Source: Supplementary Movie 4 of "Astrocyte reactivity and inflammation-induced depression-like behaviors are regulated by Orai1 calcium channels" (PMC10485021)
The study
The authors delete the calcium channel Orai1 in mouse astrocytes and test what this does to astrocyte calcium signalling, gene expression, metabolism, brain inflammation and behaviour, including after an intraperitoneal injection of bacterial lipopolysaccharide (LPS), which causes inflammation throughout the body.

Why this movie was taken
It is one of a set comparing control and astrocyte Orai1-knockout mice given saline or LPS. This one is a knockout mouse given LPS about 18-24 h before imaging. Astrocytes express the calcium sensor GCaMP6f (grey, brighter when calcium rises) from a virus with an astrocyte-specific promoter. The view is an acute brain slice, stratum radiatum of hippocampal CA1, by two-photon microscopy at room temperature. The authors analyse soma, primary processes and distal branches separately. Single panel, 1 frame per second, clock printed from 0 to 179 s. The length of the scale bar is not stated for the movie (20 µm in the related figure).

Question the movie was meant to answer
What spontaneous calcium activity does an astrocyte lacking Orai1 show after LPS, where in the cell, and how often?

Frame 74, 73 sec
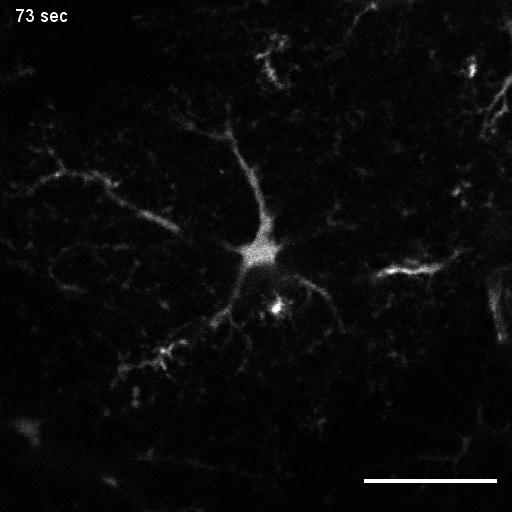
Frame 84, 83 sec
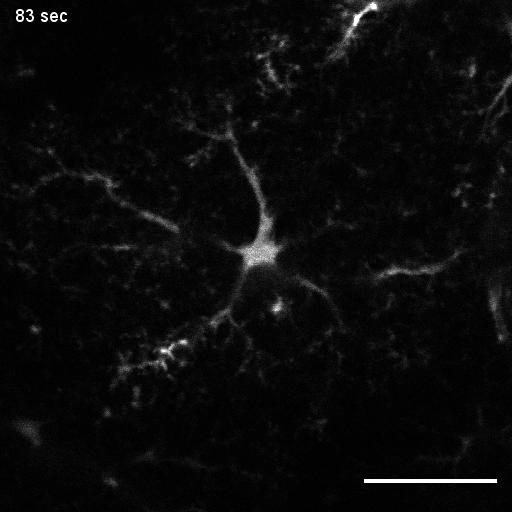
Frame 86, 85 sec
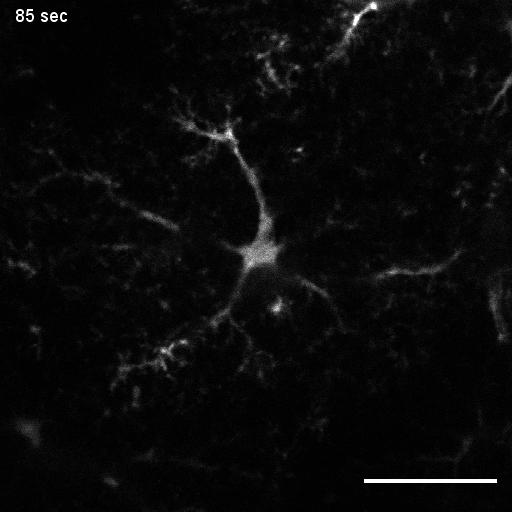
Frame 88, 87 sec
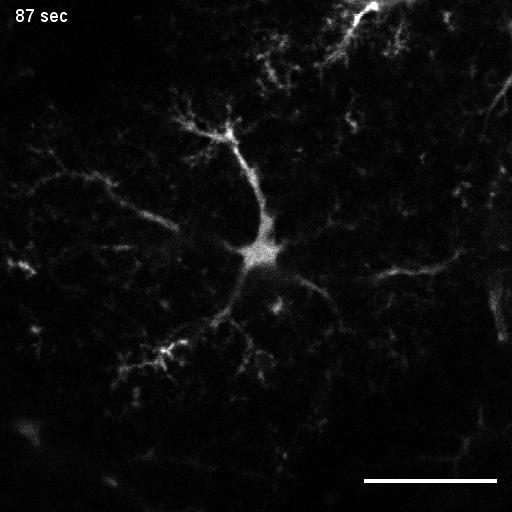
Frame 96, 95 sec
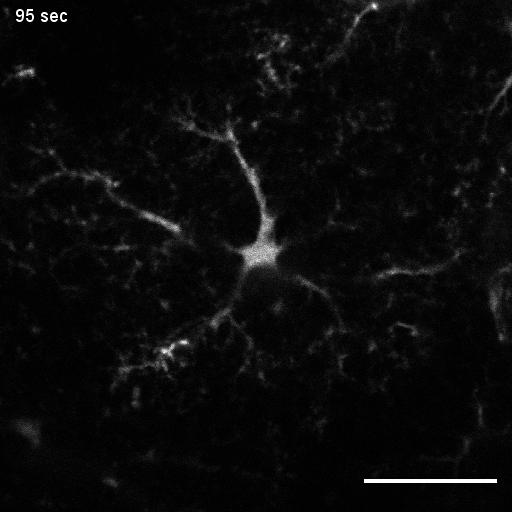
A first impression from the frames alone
A fine-branch tuft holds raised calcium for about a minute in a cell meant to lack Orai1, after a brief flash in the same area. Frames: a tuft flashes near here at 10 s and is faint by 15 s. From about 70 s a tuft in the same area lights from its upper end, widens by 76 s, is still visible in every sampled frame to about 129 s, and is gone by 138 s. This is much longer than the roughly 30 s events in the notes, which did not follow its duration. Knowledge: prolonged calcium elevation usually needs entry or repeated release with refilling, and Orai1 is a main refilling route. Inference: another entry route, mitochondrial efflux, repeated unresolved release, weak extrusion or incomplete deletion sustains it. It may belong to a neighbour.

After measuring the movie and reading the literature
Minute-long calcium plateau in an astrocyte branch tuft
In a brain slice from a mouse whose astrocytes should lack the calcium channel Orai1, one patch of fine astrocyte branches kept its calcium raised for about a minute, but a smaller patch in an untreated normal mouse did the same for even longer, so this looks like ordinary activity that need not depend on Orai1.

What could not be tested comes first. Nothing in these files shows where the calcium came from, which cell owns the tuft, or whether that cell lost Orai1. And the one comparison available went against a knockout effect: a wild-type mouse given saline shows a longer plateau.

The plateau itself is real. From clock 70 s a branching tuft near the top of the field rises from 8 to 44 grey levels within about four seconds, never falls below about 27 until the final decline, and returns to 8 between 127 and 135 s. It stays above half its plateau for 58 consecutive seconds, and its parts switch on within about 3 s and off within about 4 s of one another. Neighbouring dim twigs remain visible throughout and image shifts are at most 0.3 pixel, although the neighbourhood pattern matches less well across the offset (0.85) than across the onset (0.96).

Two details change the first description. The flash at 10 s is in an adjacent E-shaped twig; most of the tuft did not respond then. And the plateau has three humps. The stem dips only to 0.76 and 0.60 of the neighbouring peaks, while the upper twig dips to 0.40, so part of the tuft repeats and part holds. Since a brief flash nearby decays in about 2 s, calcium must have been resupplied every few seconds (inference).

The same rule applied to every movie finds complete plateaus of at least 30 s as follows: 3 in this movie, 7 in wild type with saline (longest 72-74 s), 1 in wild type with LPS and 0 in knockout with saline. Only this movie has large ones, over 500 pixels (2). With one movie per condition no genotype claim is possible.

The paper counts peaks and amplitudes, shows this cell as a maximum projection, and plots no such trace for this condition, in Fig. 6 or in the review-file version. It states that baseline fluctuations do not need Orai1, and store-operated entry is nearly absent in cultured knockout astrocytes.

Plateau responses are a known class. The nearest paper, PMC5660282, predicts that they vanish when store-operated entry is blocked. One spontaneous case in tissue meant to lack Orai1 is a possible exception, no more: at a 20 µm bar the tuft lies about 33 µm from the soma with no visible link. The mechanisms in the first reading stay untested. Event durations across the authors' 54 recorded cells would settle whether genotype matters.

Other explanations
1. Focus, drift or display: shifts up to 0.3 px, simultaneous onset over the tuft, dim neighbours persist; against this dismissal, neighbourhood correlation drops to 0.85 at offset. 0.04.

2. Repeated events fused by slow sampling or overlap: supported in the upper twig (troughs 0.40, 0.41), less so in the stem (0.76, 0.60). Fully separate events throughout the tuft: 0.1; overlapping release within a sustained signal is part of the best explanation.

3. Tuft belongs to another cell: centre about 33 µm from the soma if the bar is 20 µm, no visible link; the 40 positions best correlated with the humps all lie in the tuft. Another cell: about 0.5. Another cell that kept Orai1: 0.1-0.15, untested.

4. Orai1 loss or LPS prolongs or enlarges events (weak extrusion, mitochondria, other entry): 58 s is not the longest (WT+saline 72-74 s); KO+saline has 0. Size alone favours it. One movie per condition. 0.07.

5. Residual Orai2/3 store entry: their mRNA is unchanged and the paper does not exclude a role, but store-operated entry is nearly absent in cultured knockout astrocytes (Fig. 1d-f). 0.08.

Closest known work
PMC5660282 (opened) is nearest: ATP-evoked astrocyte responses in cortical slices are sorted into Single-Peak, Plateau (troughs above 50% of peaks), Multi-Peak and Long-Lasting (over 70 s); in small processes 10% are Plateau and 6.7% Long-Lasting. Same: waveform and duration range. Whole tuft and stem meet the 50% trough rule (0.54-0.76); the upper twig does not. Their model loses all Plateau and Long-Lasting responses when store-operated entry is blocked, and they cite agreeing drug studies, which I did not open. Left as new: one spontaneous case, in hippocampal tissue meant to lack Orai1.

PMC8827655 (opened): cortical microdomain events in vivo, mean 1.1 s; different sensor and state.
PMC5501536 (opened): CA1 stratum radiatum; entry from outside dominates in thin processes, TRPA1 present; a possible non-Orai route.
PMC8533159, PMC8216559 (reviews, opened): process events vary in duration; thrombin-evoked transients reduced in Orai1 knockouts.
PMC3893197 (not opened; abstract): spontaneous long-lasting transients in striatal astrocytes.

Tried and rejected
Threshold event detection gave misleading widths (baseline change and merged neighbours), so it was replaced by a search needing low flanks and a high floor (a check was a first version that returned no output). It recovers the tuft at 62 s. Some durations there were overstated and were re-measured on traces.

Measurements against my reading or first draft: WT+saline has more complete plateaus of at least 30 s (7 against 3) and a longer one (72-74 s), so the earlier idea that the tuft was the longest was dropped. That WT+saline event has weaker focus control (0.69 and 0.77 against 0.84) and lies beside the clock, but is visible as a tuft in the pictures. KO+saline gave 0. Upper twig and low part fall below 0.5 at a trough. Offset correlation was only 0.85. Parent branch could not be identified. Bleaching cannot make a rise; a fall to baseline in 7 s is too fast for it.

